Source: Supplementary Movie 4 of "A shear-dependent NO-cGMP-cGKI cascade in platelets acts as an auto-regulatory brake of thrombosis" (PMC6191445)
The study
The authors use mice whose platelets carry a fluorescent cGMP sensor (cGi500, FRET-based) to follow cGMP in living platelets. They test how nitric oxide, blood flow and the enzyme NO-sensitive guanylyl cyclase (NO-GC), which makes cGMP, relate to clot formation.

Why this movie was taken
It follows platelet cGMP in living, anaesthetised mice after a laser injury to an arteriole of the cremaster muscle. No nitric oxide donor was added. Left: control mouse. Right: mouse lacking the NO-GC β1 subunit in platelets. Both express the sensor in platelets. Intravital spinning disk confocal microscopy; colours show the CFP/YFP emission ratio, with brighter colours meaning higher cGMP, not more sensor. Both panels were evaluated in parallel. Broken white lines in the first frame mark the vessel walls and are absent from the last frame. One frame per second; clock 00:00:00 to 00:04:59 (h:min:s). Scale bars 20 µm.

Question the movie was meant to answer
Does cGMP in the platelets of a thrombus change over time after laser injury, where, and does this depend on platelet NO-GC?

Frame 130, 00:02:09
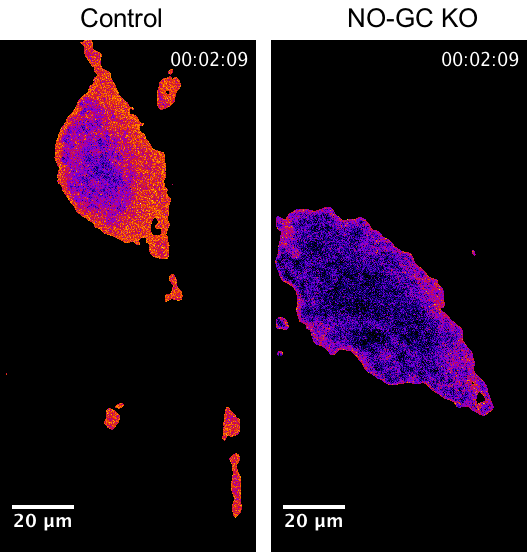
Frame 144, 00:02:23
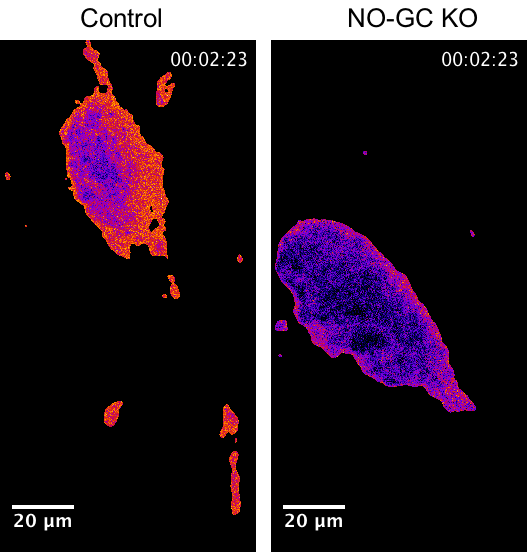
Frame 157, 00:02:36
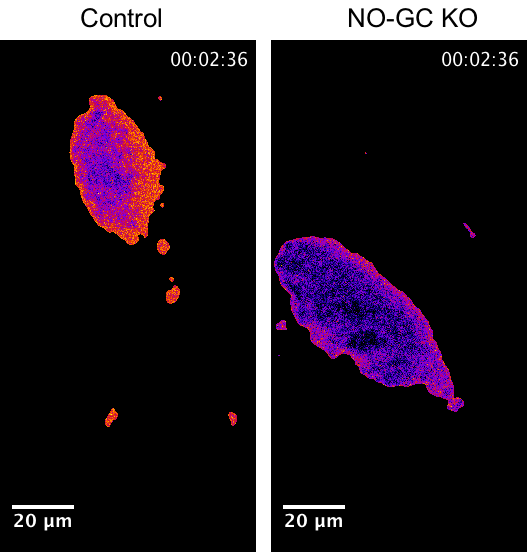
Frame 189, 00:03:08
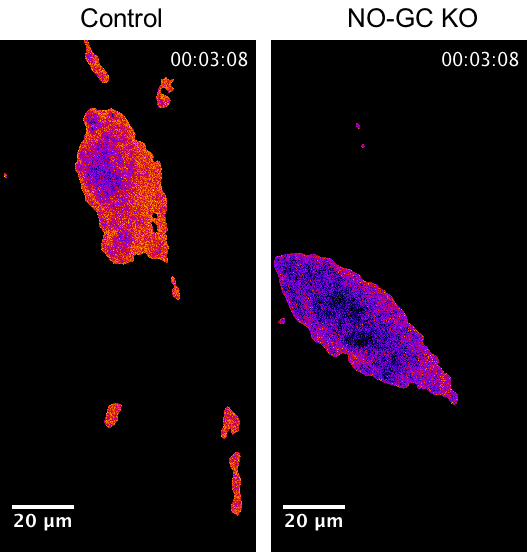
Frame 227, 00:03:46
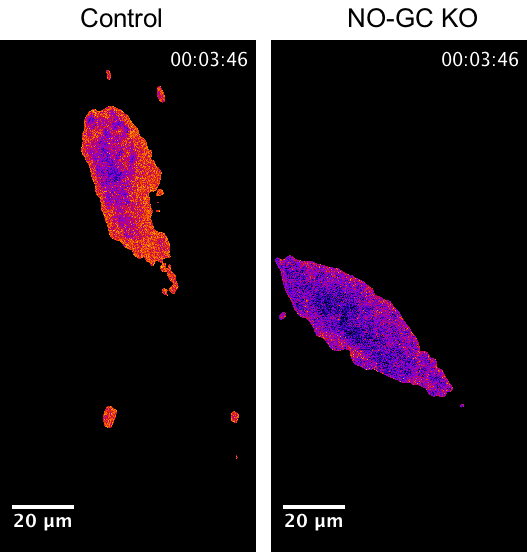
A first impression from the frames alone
A downstream lobe slides about 10 µm along the wall in one second before it is lost. Seen: at frame 188 a rounded lobe with a lower-ratio patch sits against the downstream core. At frame 189 a similar lobe with a similar patch lies about 10 µm farther downstream, with open gaps along its wall side, and my notes place its loss by about 190 s. Inference: frame 189 probably catches an embolus sliding as a coherent block, not the rebuilding I described in Note 15. A block that keeps its internal pattern would mean cohesion within the lobe exceeds its attachment to the core, so the weak plane is the interface between them.

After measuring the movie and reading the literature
Clot lobe creeps, speeds up, then disappears
In one small clot in a living mouse arteriole, a lump on the flow side crept downstream at about 1 µm per second, then moved at up to about 9 µm per second and disappeared; three of five other streaks followed on the same clot also sped up.

What the claim needs and lacks comes first. To prove a coherent block slid, one needs faster frames, several planes and raw channels; none exists here. Of the three fast steps, 186-187 and 188-189 are not matched better than random frames; only 187-188 is. Everything rests on one control thrombus, with streaks picked by eye.

The displacement is real. From frame 188 to 189, in the frame-matched YFP record (Movie 3), the lobe moves 7-9.5 µm, depending on the measure, while satellites and core stay put. But it is the end of a longer movement. A ridge creeps at 0.85 µm/s over frames 173-184, then advances 3.8, 1.0, 7.1, 5.5 and 8.7 µm per frame to 189. It leads back to a protrusion on the upstream, luminal flank and swings round the core instead of along the wall. In the slow phase most one-second matches beat random frames; overall 8 of 11 do. YFP excess falls 12-39% from 188 to 189, depending on threshold, by more than half at 190, and is gone downstream at 191. Satellites change shape in 189-192, so focus may contribute to the disappearance, and no free embolus was seen.

Supporting details fail. The gaps are already there in 184-188. The low-ratio patch is where YFP is bright, a relation equally strong in the knockout. Texture survival in the last step is mixed. So cohesion exceeding attachment is untested, as is shear as the cause; a neck in 189 allows stretching as well as slip.

On the same thrombus, 4 of 6 followed streaks speed up, one moves without doing so, and one track failed. Movement is biased downstream. Acceleration does not forecast losses in general: only 5 of 14 large one-frame losses after frame 165 fall at the end of such a streak. The knockout edge creeps more slowly and shows no large one-frame losses, but this is one thrombus per genotype on a differently drawn path, and no single lobe was tracked there.

The paper plots stepwise area loss in a control and smooth loss in a knockout (Fig. 3i, k) and slower knockout dissolution (Fig. 4). The passages I read describe no moving lobe. The nearest opened paper, PMC10771506, already reports slow stretching and abrupt embolization in laser-injury thrombi; a simulation shows peeled pieces carried downstream. What is left as new is one lobe's measured path and speeds: a new case of a known kind.

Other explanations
(a) First lobe lost and a different group attaches or comes into view downstream: about 15%. For: the fast steps 186-187 and 188-189 lack a unique match. Against: downstream ridge, similar excess in 188 and 189, both templates giving the same displacement. (b) Focus or tissue motion as the cause of the movement: about 5%; core and satellites stay put in x-y. Separately, about 25% that a focus change contributes to the disappearance in 190-191. (c) Stretching or flow of the lobe instead of slip on an interface: about 40% as the finer mechanism within the best explanation; not separable here. (d) A cGMP-distinct block: not supported; ratio follows brightness. Remainder: other.

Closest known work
Nearest: PMC10771506 (opened, passages): intravital laser-injury thrombi, with slower growth and stretching and rapid, discrete embolization. Same: slow then fast. Differs: outlines and forces, no tracked lobe in the passages read. PMC10275038 (opened, passages): simulation in which bonds stretch and break and pieces peel from the upstream end and move downstream. Differs: simulated stenosis. PMC8619398 (opened, passages): laser injury, spontaneous shrinkage after 70-100 s, embolization told apart from single-platelet loss. Differs: no lobe motion. PMC5576334 (opened, passages): loosely packed carotid thrombi of beta3-mutant mice detach repeatedly. Differs: vessel and mutant. PMC13004377 (not opened; abstract opening only): model of three-stage thrombus dynamics. Left as new: only the measured path and speeds of a luminal lobe before its loss, in one thrombus.

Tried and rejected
2-D lobe texture as proof of coherence: mixed. 1-D match for the last step: not above random frames. Low-ratio patch as a tag: explained by brightness. Gaps as a sign of sliding: present before. The 207-217 track failed. The control downstream correlation fades from 0.65 at 1 s to 0.14 at 5 s, so bulk speed holds only at short lags. KO mid-line gave no usable speed at longer lags. The control path was drawn along the lobe, the KO path straight along an edge, so the speeds are not like for like. Movie 2 has faster frames than one per second, so its lack of one-frame losses is weak. Not run: single-lobe tracking in the KO or Movie 2, blind picking of ridges, tracking in raw CFP (not available).

